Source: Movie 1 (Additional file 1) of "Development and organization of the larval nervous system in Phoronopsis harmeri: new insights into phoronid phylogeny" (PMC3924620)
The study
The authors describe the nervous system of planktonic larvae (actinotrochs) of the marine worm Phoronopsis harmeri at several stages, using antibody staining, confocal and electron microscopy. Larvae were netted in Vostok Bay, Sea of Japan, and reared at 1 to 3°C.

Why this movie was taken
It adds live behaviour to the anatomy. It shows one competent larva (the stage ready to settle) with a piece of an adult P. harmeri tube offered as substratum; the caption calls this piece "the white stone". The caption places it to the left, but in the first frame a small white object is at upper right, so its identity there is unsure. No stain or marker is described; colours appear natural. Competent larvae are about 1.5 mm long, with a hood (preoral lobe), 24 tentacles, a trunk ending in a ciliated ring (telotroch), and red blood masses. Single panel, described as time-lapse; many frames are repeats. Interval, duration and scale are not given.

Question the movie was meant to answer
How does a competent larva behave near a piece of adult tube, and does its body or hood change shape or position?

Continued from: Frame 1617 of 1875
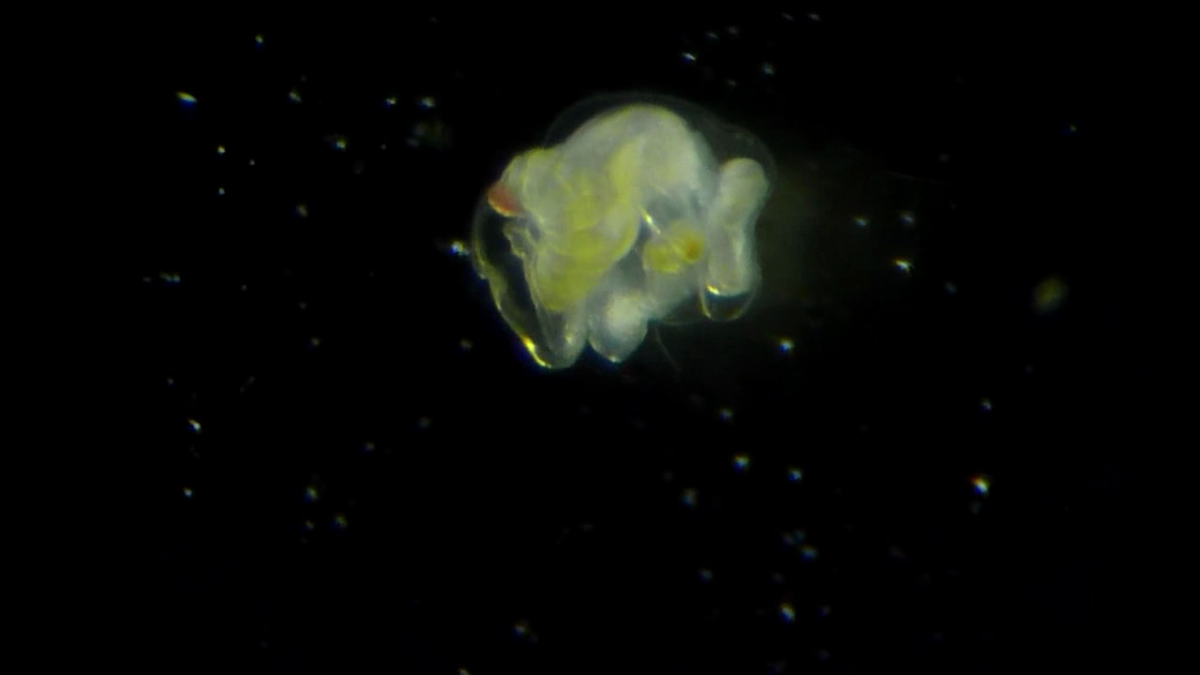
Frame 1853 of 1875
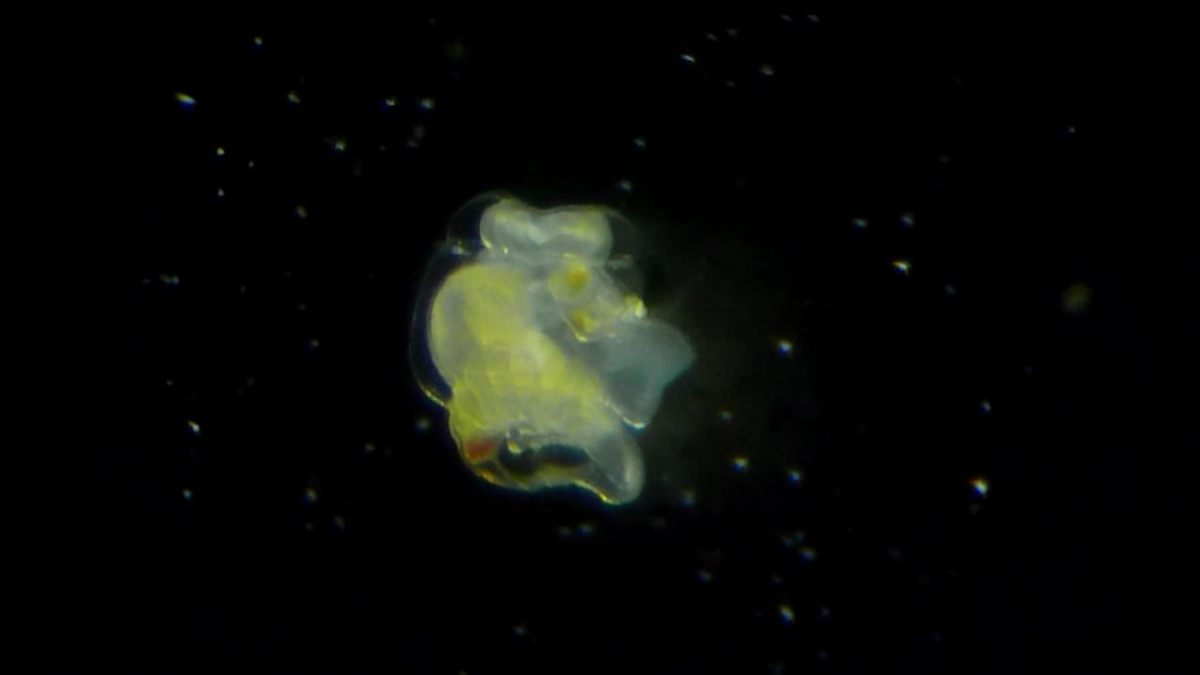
The larva stays strongly contracted while pivoting another 70 degrees or so toward its ventral side, and a broad translucent lobe comes to project between tentacles and telotroch. Most of the turn comes first; the larva then nearly halts before moving slightly again, though repeated frames make timing unreliable.

The lobe's thin, angular sheet is larval tissue, while the bright patch at its base is probably the nearly stationary pale object. The lobe becomes larger in view mainly while the larva turns. During the near-halt its tip reaches only slightly farther and its visible area hardly changes, so unveiling by roll may explain much of the increase. Coelomic fluid squeezed from the shortened trunk could be inflating ventral wall there, or long ventral tentacles may be coming into view. In this species the metasomal sac opens ventrally just under the tentacles, and high coelomic pressure after the great contraction everts it (PMC4618516), so early eversion is a serious possibility. No gut is seen entering the lobe.

Two yellow bodies near the folded ring, probably gut contents, separate as the view changes. The telotroch remains folded. The hood's edge ripples and its gap narrows, perhaps from muscle shortening or roll, without clear lifting. Prolonged contraction beside the object is shown; attachment and completed metamorphosis are not.

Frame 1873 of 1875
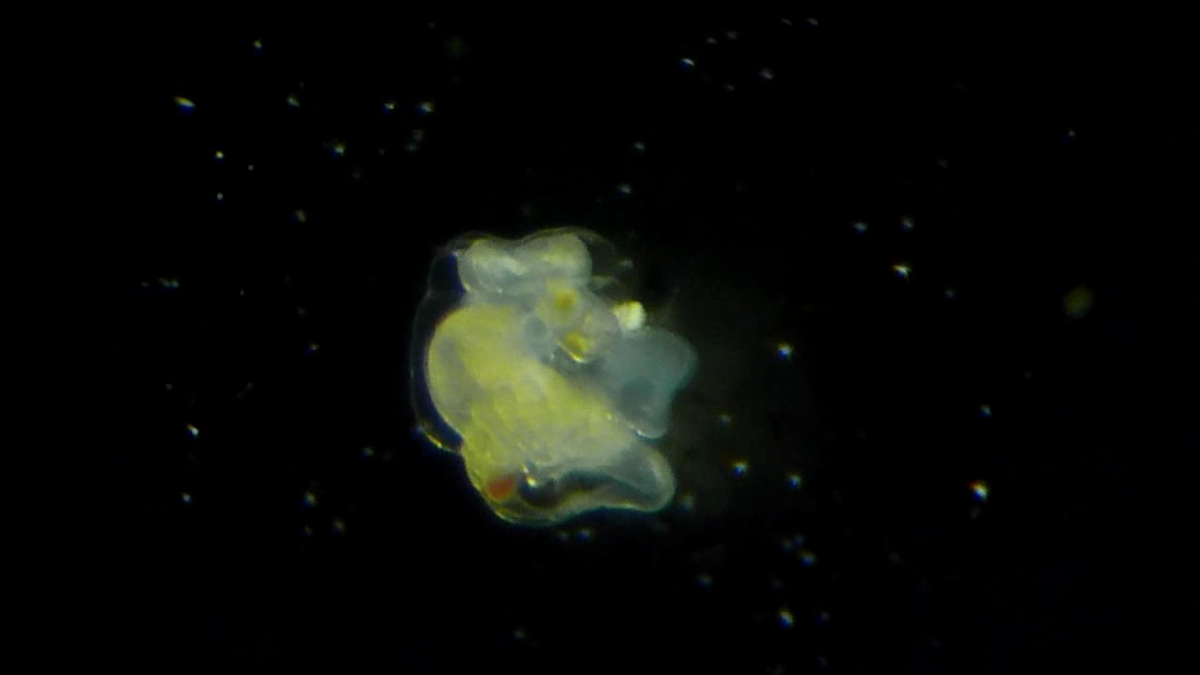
The larva ends the movie still strongly contracted, but not paralysed or attached: it pivots about another 10 degrees toward its ventral side and slips slightly headfirst. Some cilia are probably still beating, although the ring stays folded into lobes and the distance from ring to blood mass hardly changes. Sustained muscle shortening alongside continued rotation suggests that the two systems can act independently.

The pale object emerges from behind the ventral tissue while keeping nearly the same place among the particles. This confirms that it is separate from the translucent lobe and is not carried by the larva now. The lobe softens from angular to rounder, as pliable tissue would under fluid pressure or with roll. No gut enters it, so completed sac eversion is not shown; the lobe could still be the sac's first protrusion.

The hood margin smooths and swings slightly more than the trunk, perhaps by slight muscle extension, though tilt could explain it. The larva has thus changed body shape beside the object, but the object's role as trigger remains unproven.

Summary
The larva combines two motor systems: cilia, probably mainly those of the telotroch, which drive swimming, and wall muscles, which reshape a fluid-filled trunk. No interval is given, so times are frame numbers. From 1 to about 560 it circles toward its ventral side, with temporary folds laid over the turning (deep at 409). It also turns while straight, so steering does not need folding. Around 560–600 its turning slows and it meets the pale object hood first. Its tentacles then carry the object about half a body length by about 713, and it reappears at their tips at 757. The field shifts around 765. From 713 to 1249 the larva pivots beside the now almost stationary object, first with its tentacle tips there, later its ventral trunk and telotroch rim. From about 1261 the trunk contracts strongly and the telotroch folds into lobes; end-to-end length falls by about 30 percent. The contraction lasts to 1873 while slower ventral turning continues and coelomic fluid apparently shifts. In *P. harmeri* a great contraction of trunk retractors and hood depressors opens metamorphosis, and the pressure everts the metasomal sac (PMC3658900, PMC4618516), so this is probably its onset. A translucent ventral lobe is prominent by 1853; complete eversion is not seen.

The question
The movie answers partly. The larva circles, meets the pale object, carries it at its tentacles (about 640–713), stays beside it and finally contracts there, without attachment. Body shape clearly changes: compare the extended trunk at 1 and 1125, the temporary fold at 409 and the sustained contraction at 1377–1873. The hood's orientation mainly follows the body. It lies closer over the tentacles from about 1220 and stays close through the contraction, which would fit its depressor muscles, but roll prevents a clear demonstration of independent lowering. Whether the object causes the contraction is not shown: it may not be the tube piece, shortening begins just before the rim clearly touches it (1265–1273), carrying could be feeding-type handling, folding occurred away from it, and there is no control larva.

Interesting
1. The lobe at 1853–1873 could be early metasomal sac eversion. It projects ventrally near the tentacles, where the sac opens in this species, and follows the strong contraction known to precede eversion. Inflated wall or displaced tentacles remain possible, much of its apparent growth accompanies turning, and no gut enters it. Low to moderate confidence. Longer side-view filming, then fixation and sectioning, would identify it.

2. The larva carries the object with its tentacles long before it contracts (about 640–713, against 1261). High confidence in the displacement, moderate in tentacle holding, low in any sensory role. Offering tube pieces and inert beads of the same size would separate substratum testing from food handling.

3. The larva keeps rotating while its trunk and telotroch are contracted (1377–1873), so ciliary and muscular control may be partly separable. Moderate confidence in continued self-driven turning, low in separate nervous control. High-speed imaging of cilia, with muscle relaxants or serotonin-pathway drugs, could test this.

4. The larva turns toward its ventral side in every interval. This could reflect a built-in asymmetry of thrust, the curved hood acting as a rudder, or confinement in a shallow dish. High confidence in the bias, low in its cause. Filming many larvae in deep water with flow tracers, with and without tube material, would separate these and test for a cue.

